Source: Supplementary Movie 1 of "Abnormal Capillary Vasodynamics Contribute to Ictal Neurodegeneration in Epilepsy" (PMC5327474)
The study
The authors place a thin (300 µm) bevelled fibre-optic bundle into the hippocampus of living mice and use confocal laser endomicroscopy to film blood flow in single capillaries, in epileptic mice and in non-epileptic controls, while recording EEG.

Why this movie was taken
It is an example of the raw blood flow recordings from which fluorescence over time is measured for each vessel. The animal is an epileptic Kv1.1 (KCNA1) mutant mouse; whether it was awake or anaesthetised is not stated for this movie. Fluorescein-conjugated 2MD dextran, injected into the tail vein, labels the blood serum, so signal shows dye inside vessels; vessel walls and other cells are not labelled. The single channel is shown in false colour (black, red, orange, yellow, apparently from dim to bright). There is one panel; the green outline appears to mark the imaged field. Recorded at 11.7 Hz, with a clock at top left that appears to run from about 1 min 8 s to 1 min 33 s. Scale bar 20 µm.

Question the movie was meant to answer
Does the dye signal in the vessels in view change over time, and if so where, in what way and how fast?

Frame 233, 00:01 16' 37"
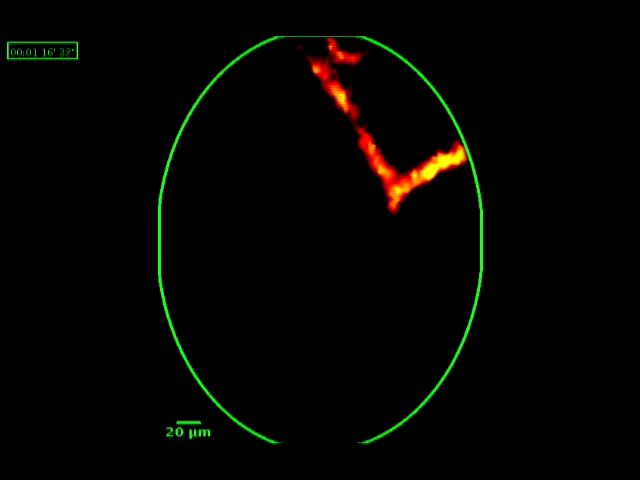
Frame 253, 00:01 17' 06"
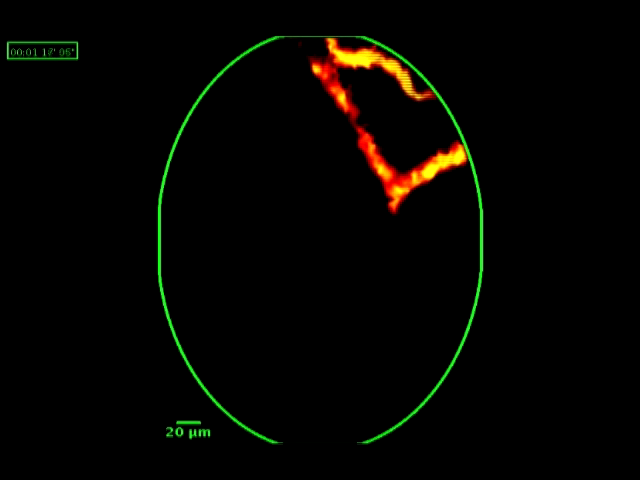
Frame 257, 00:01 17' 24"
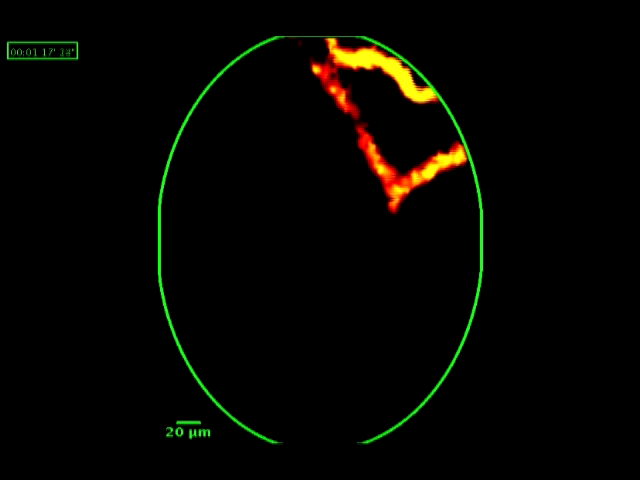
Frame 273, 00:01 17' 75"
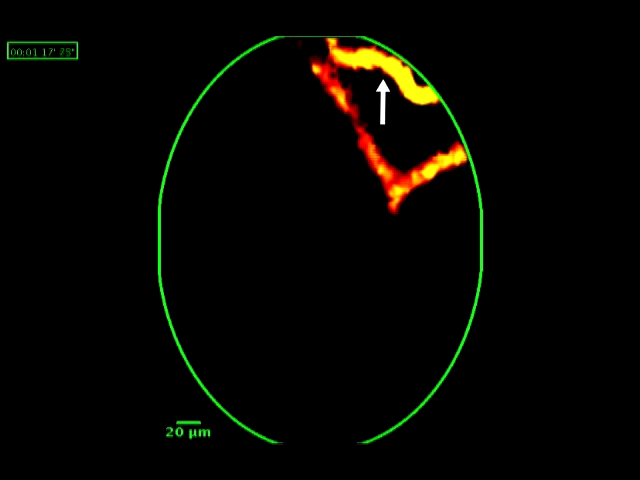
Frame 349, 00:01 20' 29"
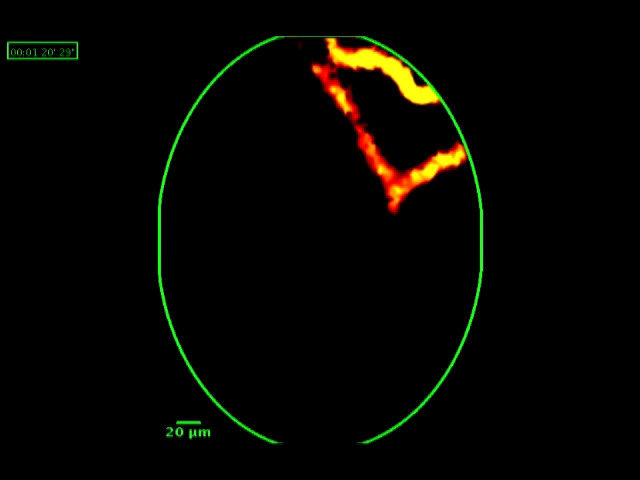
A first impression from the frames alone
One capillary gains plasma dye within about a second, then loses it over about twelve, while its neighbours stay filled. Seen: there is no clear dye in this vessel at frame 205, faint patches at 225, a filled lumen by 257, a plateau to about 349, then a decline lasting to the end with no sudden step. The two main limbs remain filled throughout. Known: a blood cell crosses a capillary segment in fractions of a second, whereas mural cells narrow capillaries over seconds. Inference: a constricted lumen forced open at a critical pressure and slowly narrowed again would give this sawtooth. Sudden clearance of a cell plug followed by gradual return of red cells, or local focal drift, would also fit. Whether the vessel relaxes repeatedly in this way is untested, because only one cycle is seen.

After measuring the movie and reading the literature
Capillary fills fast, fades slowly: already reported
In one recorded episode in an epileptic mouse, a brain capillary fills with dye in about a second and then fades over about twelve while its neighbours stay bright; the authors already describe this as a vessel opening and slowly re-constricting, and whether the fade is slow constriction or trapped dye bleaching after flow stops remains untested.

A capillary at the edge of the field is dark for about eight seconds, fills from its upper-left end to the field edge in about a second, stays bright for about three seconds and then fades until the movie ends. The first reader saw this correctly. Mean signal rises from 10 to 90% in 0.75 s and falls from 90 to 10% in 11.3 s. More than half of its pixels saturate on the plateau, but between fixed unsaturated levels 99.9% of 1,637 pixels fall more slowly than they rise. Neighbouring limbs stay filled and shift by no more than 0.15 pixel. This is one vessel and one episode.

It is not new. The paper's caption for this vessel says it releases rapidly and slowly reconstricts over 10 s, and Supplementary Fig. 2 shows the same vessel filling a second time and offers blood pressure against mural cells as the reason for the asymmetry.

The mechanism of the slow phase is open. No wall or mural cell is labelled here, bleaching was never measured, and clipping makes any fading vessel look thinner. The paper's wild-type Movie 3 gives one usable test. One limb fades along a nearly exponential curve to about a quarter of its brightness at nearly constant width, and its flicker drops from 11.5 to 3.1% while the adjacent limb keeps flickering. That suits dye bleaching in a stopped column better than a slowly closing lumen with flow. In the main movie one of four vessel pieces shows a clear, brightness-matched drop in flicker.

Several measurements go the other way. Two of the three Movie 3 closures finish much faster than that fade, and in one of three closing and opening pairs the rise is the slower phase. The fading limb was 11-12% narrower at the start of the fade than during earlier flow. In the main movie time constants vary about twofold along the vessel, the profile shrinks asymmetrically, and a gap opens at the arrowed site, all of which favour a local constriction there. Two end pieces of the main vessel give weak or mixed flicker evidence.

I therefore hold bleaching after renewed arrest and slow mural-cell narrowing about equally likely, and a combination is reasonable: a local closure stops flow and bleaching sets the slow time course elsewhere. Gradual return of red cells and focus drift are less likely. The finding as submitted is already in the source paper and scores low. Its only fresh part is a caution, resting on one well-tested fade in one other movie, that some "onset" times may partly reflect the laser.

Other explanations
1. Mural cell slowly narrows the lumen over about 10 s (the authors' reading and, in outline, the first reader's), about 40%. For: gap at the arrowed site and earlier dimming on its left; twofold spread of time constants; apparent narrowing of the right arm from 18 to 6 px at half height, although clipping narrows a fading vessel too; mural-cell-located constrictions elsewhere in the paper. Against: the one unclipped fade that could be tested kept its width.
2. Plug clears, then red cells gradually refill the vessel, about 10%. For: sudden filling; the flicker evidence against it is clear in only 1 of 4 pieces here. Against: red cells should add flicker or moving gaps, not reduce it.
3. Focus drift or tissue motion, about 7%. Against: limbs shift at most 0.15 px and stay within about 4% in brightness; filling travels along the vessel. A purely local axial shift cannot be excluded in one plane.
4. Display or file artefact, about 3%. Clipping and blended frames are present, but unsaturated pixels show the same asymmetry.

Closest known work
Nearest: PMC5327474 (source, opened): same movie, same vessel, same asymmetry; the fade is taken as slow constriction. What is left as new is only the untested suggestion that some fades are dye bleaching in a stopped column.
PMC11537984 (opened, passages): in vivo pericyte-located capillary constriction and stalling seen as shadows in dye, in a different model; no sawtooth dye trace in the passages read.
PMC10495839 (opened, passages): capillary stalls recognised by shadows that stop changing, most under 8 s; same logic as the flicker test here, no dye fade in the passages read.
PMC12340613 (opened, passages): brief stalls with rapid recovery when flow resumes; measures oxygen.
PMC8301485 (opened, passages): review of pericytes in epilepsy; no such time course in the passages read.

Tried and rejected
Saturation as the cause of the asymmetry: rejected with unsaturated levels. Lateral drift: rejected. Narrowing in the main movie by profile width: inconclusive, both ends of the display are clipped. One common bleaching time constant for all pixels: not met, about twofold spread. Fast-rise, slow-fall rule in Movie 3: holds in 2 of 3 pairs, reversed in 1 of 3 and in a partial dip. Correlation of fluctuation between adjacent pieces: uninformative (-0.1 to 0.29 in the vessel, 0.16 to 0.43 in limbs). Patch flicker: lower in the vessel at matched brightness (10-15 against 19-23) but far from absent. Matching the trace to Supp. Fig. 2C by one time scaling: by eye no single factor fits. Limb dimming on the plateau as flow sharing: one episode, not pursued. Movie 3 times are in file frames only; its time base was not established.

